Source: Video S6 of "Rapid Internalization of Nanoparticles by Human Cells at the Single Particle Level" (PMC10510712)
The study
The authors add fluorescent carboxylated polystyrene nanoparticles (40, 100 or 200 nm, pre-coated with serum biomolecules) to living cultured human cells. They film single particles at the outer cell membrane by confocal microscopy, with the particle dispersion still present, and measure how long each stays there and what becomes of it.

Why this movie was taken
It is an example from the part of the study that follows individual particles at and near the membrane. Red is the membrane stain CellMask Orange; cyan is yellow-green nanoparticles. The white arrow marks the particle or site of interest. It is a single panel with 4 frames about 1.33 s apart (clock 0.00 to 3.99 s); scale bar 3 µm. The timing matches the fast experiments in one focal plane, in which the membrane was imaged only before and after the particle series, so the red may not update between frames. The cells are most likely human embryonic kidney (HEK) cells; neither the cell line nor the particle size is stated for this movie.

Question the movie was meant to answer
Where is the arrowed particle relative to the membrane stain in each frame, and does this change over a few seconds?

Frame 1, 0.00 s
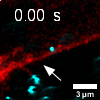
A cultured human cell, probably HEK, meets a suspension of polystyrene nanoparticles at its plasma membrane. CellMask inserts into the lipid bilayer and outlines the cell edge; the faintly speckled side is probably cell interior, and the dark side medium. A thin stained protrusion reaches into that medium. Each particle wears a coat of serum biomolecules, which can dock on receptors or other surface molecules. Such contacts may break within moments, persist, or lead to uptake. In other cells, clathrin coats that last under about 20 s are generally thought too short-lived to internalise cargo (PMC7192580), although some clathrin-independent routes are triggered within seconds (PMC7319585).

The arrow lies in the medium and points at a stretch of membrane about 1 µm beyond its tip, and no particle is there yet. About 2 µm away, one particle overlaps the cell-facing margin of the stain, its centre about 0.4 µm cell-side of the brightest line. Its compact, round image means it barely moved while scanned, so it is probably tethered or already internalised; a sloping membrane blurred over this distance could look the same. The particles in the medium appear jagged or streaked, as expected if they diffuse during the scan, although clusters could contribute. The cell is therefore exposed to a mobile supply, with no contact yet at the arrowed membrane.

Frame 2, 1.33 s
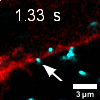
A nanoparticle has reached the cell surface: it now overlaps the outer margin of the CellMask band at the arrowed membrane, which was empty 1.33 s earlier. Its centre lies about 0.3 µm to the medium side of the brightest stain, close enough for contact at this resolution.

Brownian motion probably delivered the particle, since particles of this size can diffuse several micrometres in a second; its origin cannot be traced, and it may have come from another focal plane. Its image is as compact as that of the confined neighbour, which suggests slowing, perhaps because its biomolecule coat has engaged surface molecules, but the faint outward tail leaves room for residual motion or a passing collision. One frame cannot show binding, and uptake is not shown.

The neighbouring particle shifted only about 0.2 µm, supporting confinement, while those in the medium have rearranged completely; one jagged signal now touches the outer margin farther along. The membrane picture is the same image as before rather than a new one, so it marks where the membrane was when stained and imaged, and any membrane response would be missed.

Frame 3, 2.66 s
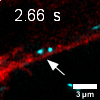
The arrowed nanoparticle appears to have passed from the outer margin of the cell's CellMask band to its cell-facing side, about 1.1 µm in 1.33 s. The outer contact site is empty, and a particle now lies about 0.6 µm cell-side of the brightest stain and 1.2 µm from the confined neighbour, which has hardly moved. The arrow has shifted too, so it follows a particle rather than marking a fixed membrane site.

The study's working rule, a separation of at least 0.24 µm between particle and membrane peaks on the cell side, would count this position as internalised, so rapid entry is the reading the arrow invites. The images cannot confirm it. A free particle of even 200 nm should typically move about 4 µm in this interval and smaller ones farther, so the short step, if this is one particle, suggests hindered motion at or near the cell, though it is not impossible for free diffusion. Clathrin-mediated uptake usually takes longer, while faster endocytosis, direct passage through the bilayer, sliding over or under a sloping cell edge, and replacement by a second particle all remain possible. Streaked, apparently mobile signals farther along the cell-facing side suggest that medium may overlap this region, which keeps the sloping-edge reading alive. The membrane image is still the same one, so the edge itself could have moved. The jagged signal at the outer margin is also gone, consistent with fleeting contact.

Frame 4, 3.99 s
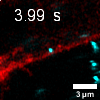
The arrowed nanoparticle has left its spot on the cell-facing side of the stain, while the confined neighbour remains. The particle still visible is compact and lies within about 0.1 µm of the neighbour's last position. The other particle, in line with the arrow at 2.66 s, is gone, and so is the arrow.

The arrowed particle was therefore seen near the membrane in only two frames, and never twice in one place, so stable binding is not shown. Its disappearance does not decide where it was: a particle in medium over or under a sloping cell edge could diffuse out of the focal plane, and so could one carried or drifting inside the cell. A faint haze about 2 µm away on the same side, absent in the previous frame, could be it out of focus, but the link cannot be proven.

The neighbour has stayed within about 0.25 µm for 4 s, centred roughly 0.4 µm cell-side of the brightest stain, so it is the better candidate for a tethered or internalised particle. Fresh streaked particles have appeared in the medium, one close to the outer margin, so the cell's exposure continues.

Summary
A cultured human cell, probably HEK, is continually sampled by diffusing nanoparticles, whose biomolecule coats can engage its surface. Most encounters seen here are brief. At 0.00 s no particle lies at the arrowed stretch of membrane. At 1.33 s one overlaps the outer margin of the CellMask band, about 0.3 µm to the medium side of its brightest line. At 2.66 s that spot is empty and a particle lies about 1.1 µm away, roughly 0.6 µm cell-side of that line. By 3.99 s this particle has left the focal plane or moved elsewhere. A neighbouring particle stays about 0.4 µm cell-side in all four frames, shifting only 0.2 µm or less between frames, so it is probably tethered or internalised. Particles in the medium rearrange completely between frames, as expected for Brownian motion. The arrowed sequence looks like contact followed by rapid entry, but the movie shows no wrapping or vesicle. Clathrin coats lasting under about 20 s are generally thought too short-lived to internalise cargo (PMC7192580), whereas some other routes are triggered within seconds (PMC7319585). The same membrane image is used in every frame, so the membrane's own response is unknown.

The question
The arrowed particle changes position relative to the stain: absent at 0.00 s, on the outer margin at 1.33 s, cell-side at 2.66 s, and no longer seen there at 3.99 s. By the study's working rule for internalisation (particle and membrane peaks at least 0.24 µm apart on the cell side), the position at 2.66 s counts as inside, within 1.33 s of the first visible contact. That is an apparent crossing, not a demonstrated one. With 1.33 s gaps these could be two different particles, and with one focal plane and a static stain image, a particle over or under a sloping edge, or a shifted membrane, would look the same. If it was one particle, its 1.1 µm step is short compared with the 4 µm or more typical of free diffusion at these sizes, which suggests hindrance near the cell but does not say on which side of the membrane. The single compact particle left at 3.99 s best matches the confined neighbour, although identities could have been swapped. Stable binding is not shown.

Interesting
The neighbouring particle stays confined from 0.00 to 3.99 s while others come and go. Its offset also meets the study's internalisation rule from the first frame, so it may have entered before the clip; a surface tether, a membrane pit or a vesicle could all hold it. I am confident of confinement, not of its cause. Longer tracking with z-stacks, plus a membrane-impermeant quencher or labelled clathrin, would help separate these.

Faint or streaked signals appear cell-side of the band in every frame, such as farther along the edge at 1.33 and 2.66 s, about 1 to 1.6 µm from it. They may be particles diffusing in medium above or below a sloping cell, or mobile particles inside it. If the former, being cell-side of the stain is not enough to call a particle internalised. My confidence in either is low to moderate. Adding a soluble, membrane-impermeant dye would show whether medium occupies that region.

At 0.00 s a jagged particle signal touches the tip of the thin protrusion; by 1.33 s it is gone. The protrusion, perhaps a filopodium or retraction fibre, may offer brief contacts, but chance overlap is equally plausible. Confidence is low. Dwell times at protrusions could be compared with those at randomly chosen sites in the medium.

